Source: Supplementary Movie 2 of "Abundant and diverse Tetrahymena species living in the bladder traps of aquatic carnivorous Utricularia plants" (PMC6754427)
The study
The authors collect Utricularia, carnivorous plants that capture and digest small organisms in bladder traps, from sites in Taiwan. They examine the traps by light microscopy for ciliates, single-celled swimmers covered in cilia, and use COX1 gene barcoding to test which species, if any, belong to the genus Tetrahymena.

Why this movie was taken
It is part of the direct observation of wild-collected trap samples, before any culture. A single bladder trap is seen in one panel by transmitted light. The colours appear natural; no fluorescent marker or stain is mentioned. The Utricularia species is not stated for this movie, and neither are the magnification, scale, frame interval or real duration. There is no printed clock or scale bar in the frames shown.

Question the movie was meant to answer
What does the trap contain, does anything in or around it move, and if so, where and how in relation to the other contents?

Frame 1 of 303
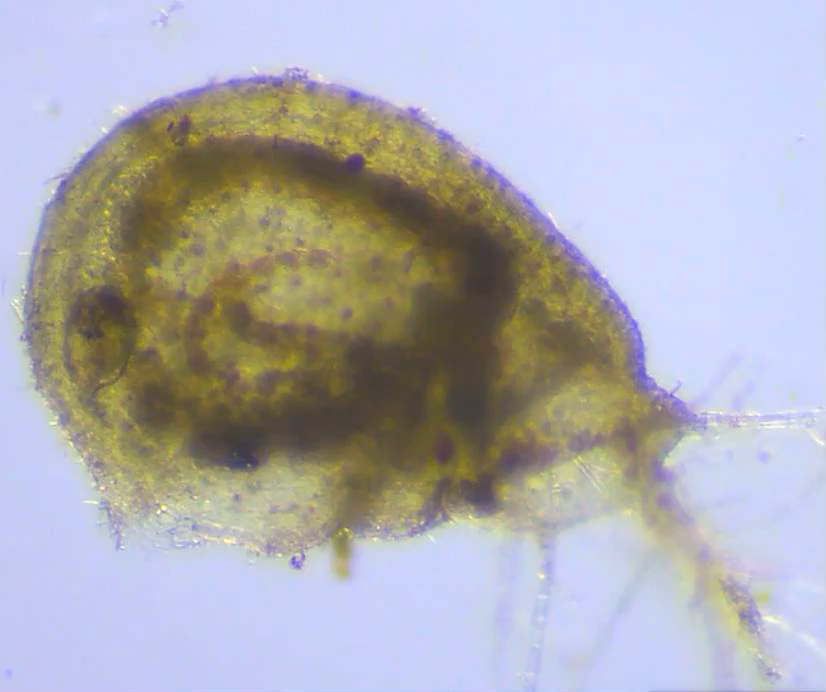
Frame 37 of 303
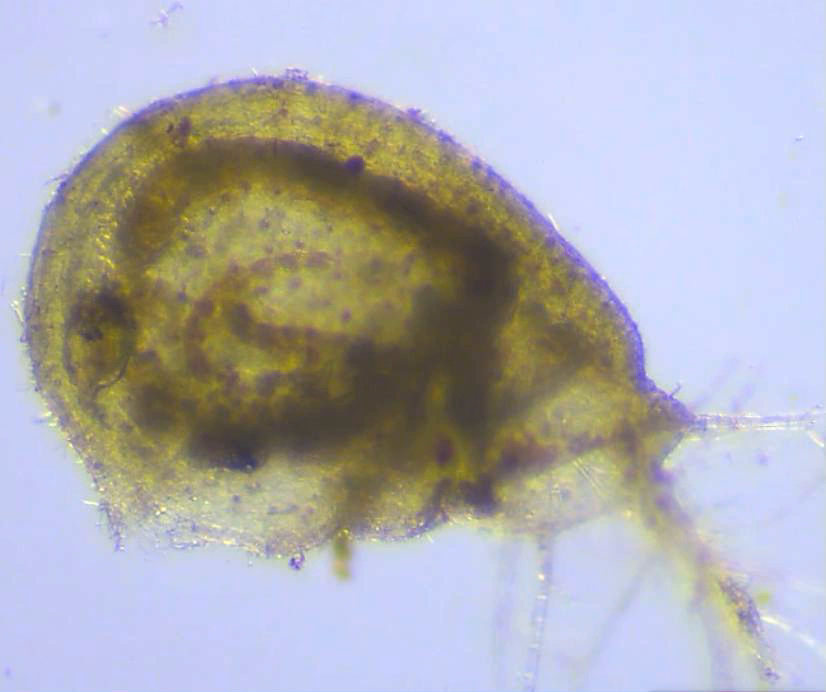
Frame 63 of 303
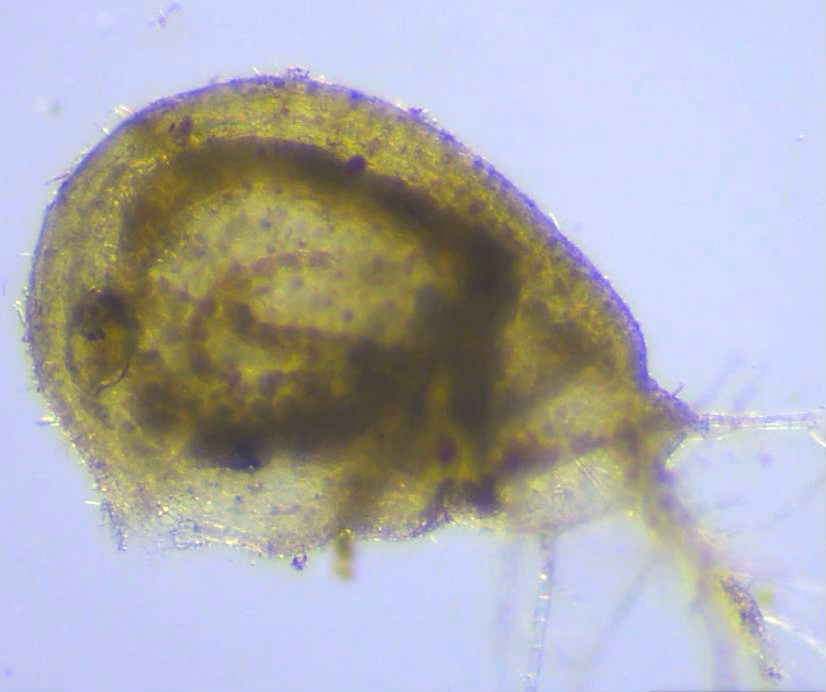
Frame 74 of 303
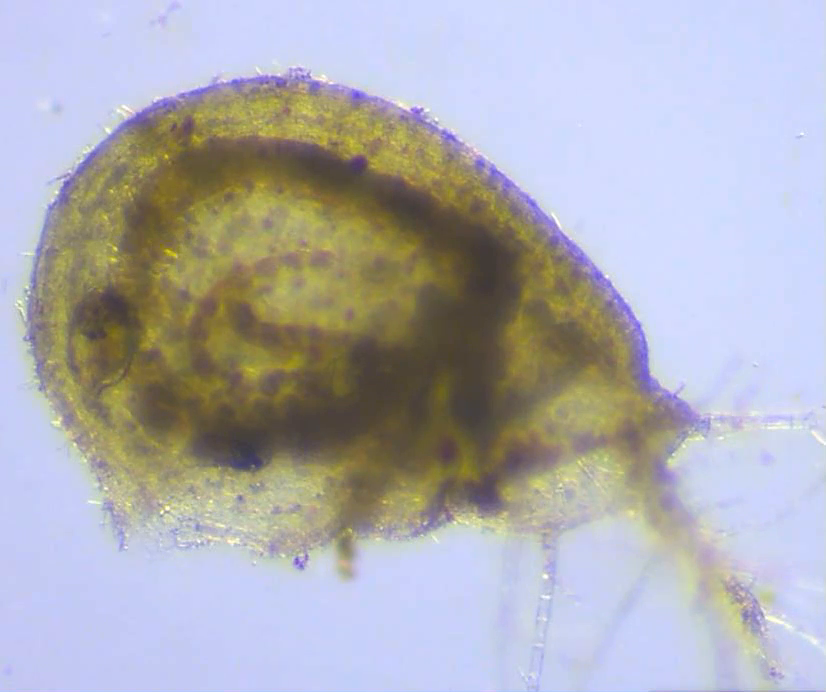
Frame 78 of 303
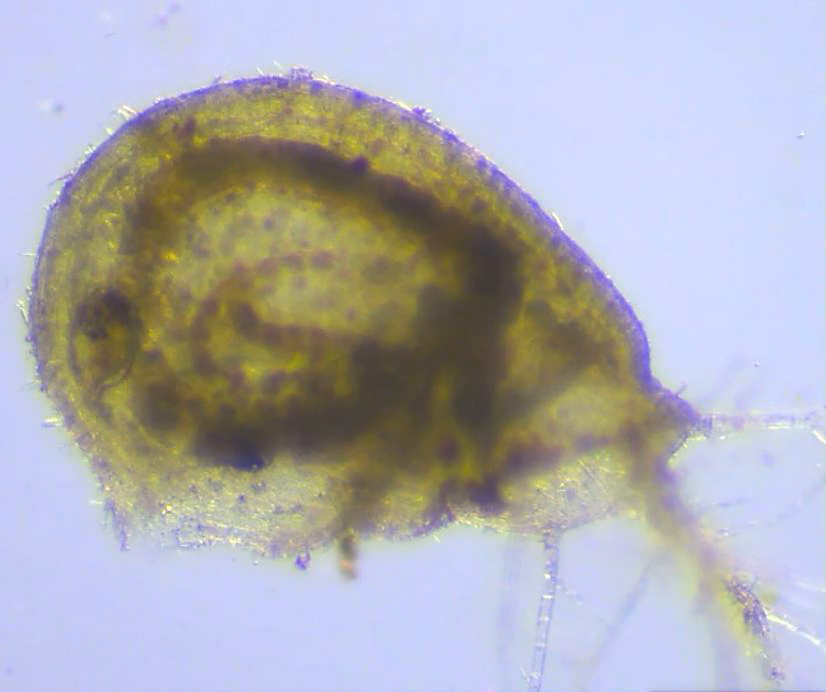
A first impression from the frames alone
Probable crowded live cells keep rearranging in a narrow strip of an otherwise motionless trap. Seen: pairs one to two frames apart (216/217, 233/234, 249/251) look almost alike, while frames about eight or more apart usually show a different set of glints and streaks; the wall, glands and oval body keep their patterns. The glint pattern therefore loses its memory over several frames, which fits bodies turning in place better than single-frame noise. Inference: crowded ciliates or other motile microbes on decaying prey. Known: Utricularia traps can house dense ciliate populations. Cilia, cell outlines and long paths are unresolved, and frames about 86-147 are too defocused to test.

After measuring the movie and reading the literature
Ciliates probably swarm beside prey in bladderwort trap
At one end of a single, mostly still bladderwort trap, small glints keep changing places throughout the film, most likely the crowded ciliates that the authors say this movie shows around decaying prey.

One bladderwort trap looks still but is busy at one end. Beside the dark contents near the rounded end, bright glints keep changing while the wall and the oval body keep their pattern. The decisive control, a fixed or dead trap, does not exist in this set, so what causes the change is inferred.

The change itself is secure for this trap. The file repeats images: 134 of 302 steps show almost no change, so I used unique images. In 83 of 83 steps the strip changed more than the left wall and the oval body, and in 82 of 83 more than the top wall. Its correlation falls to 0.47 after eight images; walls of similar contrast stay near 0.95. Allowing each small patch to shift by up to 12 pixels raises the strip only to about 0.62, so simple sliding of tissue does not explain it. Part of the step size is shared with the wall (r=0.45).

Two details need correcting. The active zone is wider than a strip and appears on both sides of the dark band, and a few small patches elsewhere also change. The strip may just be the clearest window beside opaque contents.

What moves? Glints wander and vanish without a repeating beat, and 20-23% of tracks shift four pixels or more against 2-9% in controls. Movie 3 shows packed rounded bodies inside a trapped larva that rearrange while a stem and an appendage persist, although the cuticle also drifted. Cultured Tetrahymena on fibres in Movie 4 rearrange too; Movie 1 is equivocal. Crowded live microbes, most likely ciliates, fit best. Whether they turn in place or make short moves is untested. Neighbouring patches sometimes moved together in small samples, so deforming tissue is not fully excluded. Genus, feeding and depth cannot be read here.

None of this is new. The authors' legend says that Movies 2 and 3 show Tetrahymena-like ciliates associated with decaying prey, and their Results suggest that the cells may feed on it. Figures 1, 3, 4 and 5 show no motion data; Figure 2, a tree by its legend, was not opened. Darwin described such swarms, as a review quotes, and about 50,000 ciliates per millilitre have been counted in old traps. What remains as new is a motion map with wall controls for one trap. Whether the swarm is truly confined to that end is open.

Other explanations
1. Codec noise, repeats or key-frame refresh: about 0.02. Repeats were removed; change is present in 82-83 of 83 steps and decays over several images, while equal-contrast wall does not decay.
2. Focus or registration jitter: about 0.03. It should affect the wall, which stays 0.93-0.96; best-shift alignment does not restore the strip. It does contribute to step size (r=0.45).
3. Twitching or gut movement of a live animal: about 0.05. A shift within 12 px restores only part of the match (0.47-0.49 to 0.62-0.63) and there is no beat. Partial recovery and short-range coherence (small n) mean that deforming tissue is not fully excluded.
4. Motile microbes other than ciliates: about 0.1. Euglenids are known in traps.
5. Cells crawling on the outer wall: under 0.05. Swimmers do occur in the water outside, but the main zone is fixed beside the dark contents in both windows. Depth not measured.

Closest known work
Nearest: PMC6754427 (source, opened): same movie and same claim, ciliates on decaying prey. Left as new: only a decorrelation map with wall controls for one trap.
PMC6297986 (opened by keyword): up to about 50,000 ciliates per ml in the oldest U. reflexa traps, tens to hundreds of individuals per trap; same crowding, but counted in trap fluid as bacterivores, not located beside prey.
PMC8707321 (opened by keyword): review quoting Darwin that bladders with decayed remains 'swarmed' with Infusoria; same phenomenon, no motion measure.
PMC12516953 (search opening only): T. utriculariae and its algal symbiont; different question.

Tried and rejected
Duplicate and key-frame explanation: rejected. Global jitter: rejected as the main cause. Rigid local shift of prey: rejected as a full account by best-shift matching. Direction coherence: inconclusive, since few vectors passed the threshold. Median spot lifetime: uninformative; time-weighted lifetime is shorter in the strip (10.3 vs 17-19 early; 13.9 vs 20-29 late). First Movie 3 analysis: discarded because camera movement decorrelated the controls. Movie 1 test: equivocal. My first draft placed the feeding statement in the Discussion; it is in the Results.

